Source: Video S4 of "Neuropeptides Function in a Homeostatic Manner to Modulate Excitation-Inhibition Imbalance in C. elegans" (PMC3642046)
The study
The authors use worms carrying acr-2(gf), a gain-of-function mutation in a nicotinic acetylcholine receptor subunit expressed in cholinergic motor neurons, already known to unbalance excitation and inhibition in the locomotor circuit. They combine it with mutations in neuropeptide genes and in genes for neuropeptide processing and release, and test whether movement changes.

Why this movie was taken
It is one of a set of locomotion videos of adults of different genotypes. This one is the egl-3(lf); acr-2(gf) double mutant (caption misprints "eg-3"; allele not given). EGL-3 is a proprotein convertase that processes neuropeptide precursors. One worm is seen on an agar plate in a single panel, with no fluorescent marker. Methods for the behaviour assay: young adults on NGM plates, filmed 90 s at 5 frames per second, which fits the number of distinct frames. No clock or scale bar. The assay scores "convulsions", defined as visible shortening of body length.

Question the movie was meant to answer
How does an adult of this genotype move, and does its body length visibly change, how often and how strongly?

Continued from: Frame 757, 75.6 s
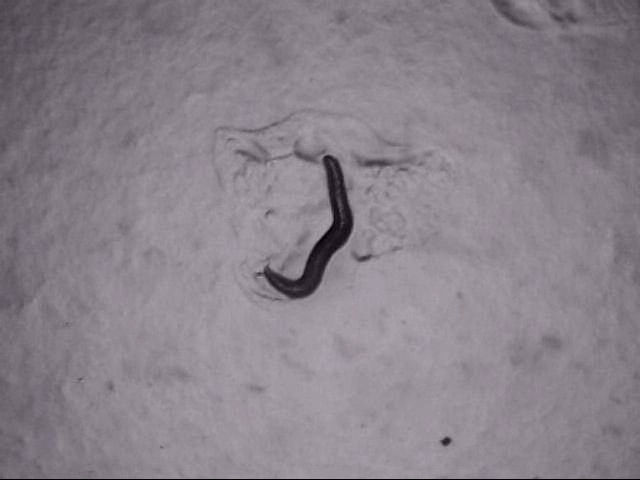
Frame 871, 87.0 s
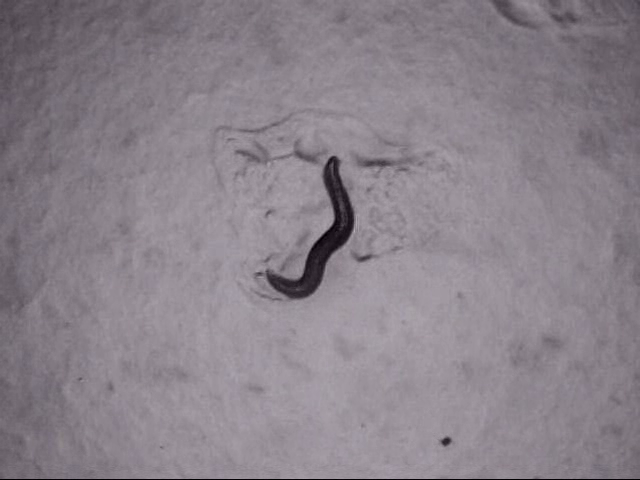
The worm's slow front-end shortening turns abruptly into a whole-body convulsion, which relaxes and is followed by another. Between about 75.7 and 76.6 s the body loses a further 5–6% of its length as the tail tip moves inward by about 2%, so the total loss since 73 s reaches about 9%. Joint contraction of opposing muscles thus built slowly at the front, then spread along the body within about a second. Perhaps excitation has to pass a threshold in the motor circuit before the trunk and tail join in.

The nose narrows by 79.4 s, the head advances by about 4–5%, mostly by 81.3 s, and the tail eases outward. The body holds this length until about 85 s.

From about 86 s it shortens again, by roughly 5% of its length by 87.0 s, with the head back by about 4% and the tail by 1–2% around a fixed midbody. The nose swings toward the outer side of the bend behind it as this starts, so one-sided contraction accompanies the joint contraction.

The rhythm persists at roughly 10–13 s, somewhat looser than before, which fits recurring convulsions from acr-2(gf) overexcitation. No crawling wave follows.

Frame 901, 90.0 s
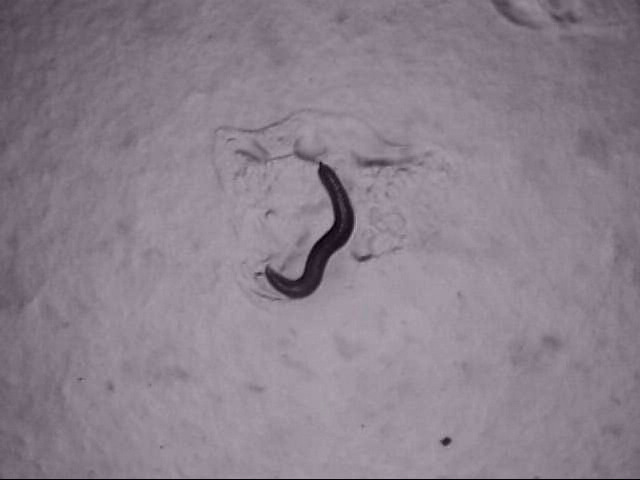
The worm's latest convulsion deepens, peaks and begins to relax. The head tip draws back by a further 5–6% of body length, mostly by 88.0 s, as the head turns blunt and swings toward the inner side of the bend behind it. This reversal of the nose bend shows one-sided excitation switching sides. The swing explains part of the retraction, but the body also shortens along its own curve, to about 9% below its rested length by 88.2 s, so opposing muscles are contracting together. The additional shortening lies in the front; the tail, already drawn in slightly by 87.0 s, adds almost nothing.

After about 89 s the nose narrows to a point and the head regains roughly half of that retraction, while the tail eases outward by only about 1%. The midbody stays put, so muscles are probably relaxing mainly at the front.

Over 90 s, I count nine convulsions, about six per minute, and no crawling. Overexcitation from acr-2(gf) is the likely driver. Published counts for acr-2(gf) alone are about nine per minute (PMC2787625), but one animal filmed under other conditions cannot show whether loss of EGL-3 weakens or strengthens convulsions.

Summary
The worm's body wall muscles bend it when one side contracts, and shorten it when dorsal and ventral sides contract together. Relaxation then lets internal pressure and the elastic cuticle restore length. In earlier work, acr-2(gf) favours co-contraction by raising cholinergic excitation and lowering inhibition (PMC2787625).

Over 90 s, this worm stayed in place and convulsed nine times, starting near 1, 11, 21, 30.5, 42, 52.5, 62, 73.5 and 86 s. Each time the head and tail drew toward a fixed midbody, and the body became shorter along its own curve. The head was often bending to one side at the same time. In seven of the nine, most of the shortening took about 1.2–1.4 s; the last took about 1.6 s. The one that began at 73.5 s crept in at the front for about two seconds before an abrupt step near 76 s involved the tail. Recovery was slower, usually three to four seconds for most of the length, and was only about half complete when the movie ended. The worm was nearly still between bouts, and no bend became a crawling wave.

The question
The movie answers it for this animal. The adult does not crawl; it moves its head and neck and repeatedly shortens. Its body length visibly changes nine times in 90 s, six per minute. Seven convulsions reach about 8–11% of body length, the first about 6% and the one near 43 s about 5%. These are lengths along the body, so bending in the plane does not explain them; head tilt and the faint tail tip leave an uncertainty of one or two percentage points. Comparing 52 with 54 s shows the change well. One worm cannot show what losing EGL-3 does. Published counts for acr-2(gf) alone are about nine per minute (PMC2787625), and the acr-2(gf) animal in the companion video is too coiled for the same measurement. It also stays on one spot, so the failure to crawl is not specific to egl-3 loss.

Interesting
1. The convulsions recur about every 9–14 s, mostly close to ten. This could reflect slow build-up and exhaustion in the motor circuit, or an unrelated rhythm; defecation in wild type is slower. Confidence is high for the spacing in this worm and low for the cause. Calcium imaging of cholinergic and GABA motor neurons, with defecation scored in the same animals, would test this.

2. The head and neck change sides (42.4, 64 and 86–88 s), yet bends do not enter the trunk. Head circuits may work while propagation fails, perhaps through excess trunk tone. Blocked peptide release need not prevent crawling: an unc-31(lf); acr-2(gf) animal in a companion video formed new bends and crept forward. In other work, loss of FLP-1 and FLP-18 enhanced acr-2(gf) convulsions, whereas loss of UNC-31 suppressed them (PMC7272019), so removing many peptides through EGL-3 may have mixed effects. I am confident of the uncoupling, not of its cause. Comparing both single mutants, and restoring EGL-3 in motor neurons or in head neurons, would help.

3. Shortening was faster than recovery, and strength varied about twofold with similar onset times. Active contraction followed by passive relaxation could explain the first, and recruitment of more or less muscle the second. The two-stage bout at 73.5–76.6 s hints at a threshold for spread from front to tail. Confidence is good for the asymmetry and low for the threshold. High-speed midline tracking with muscle calcium imaging would test both.

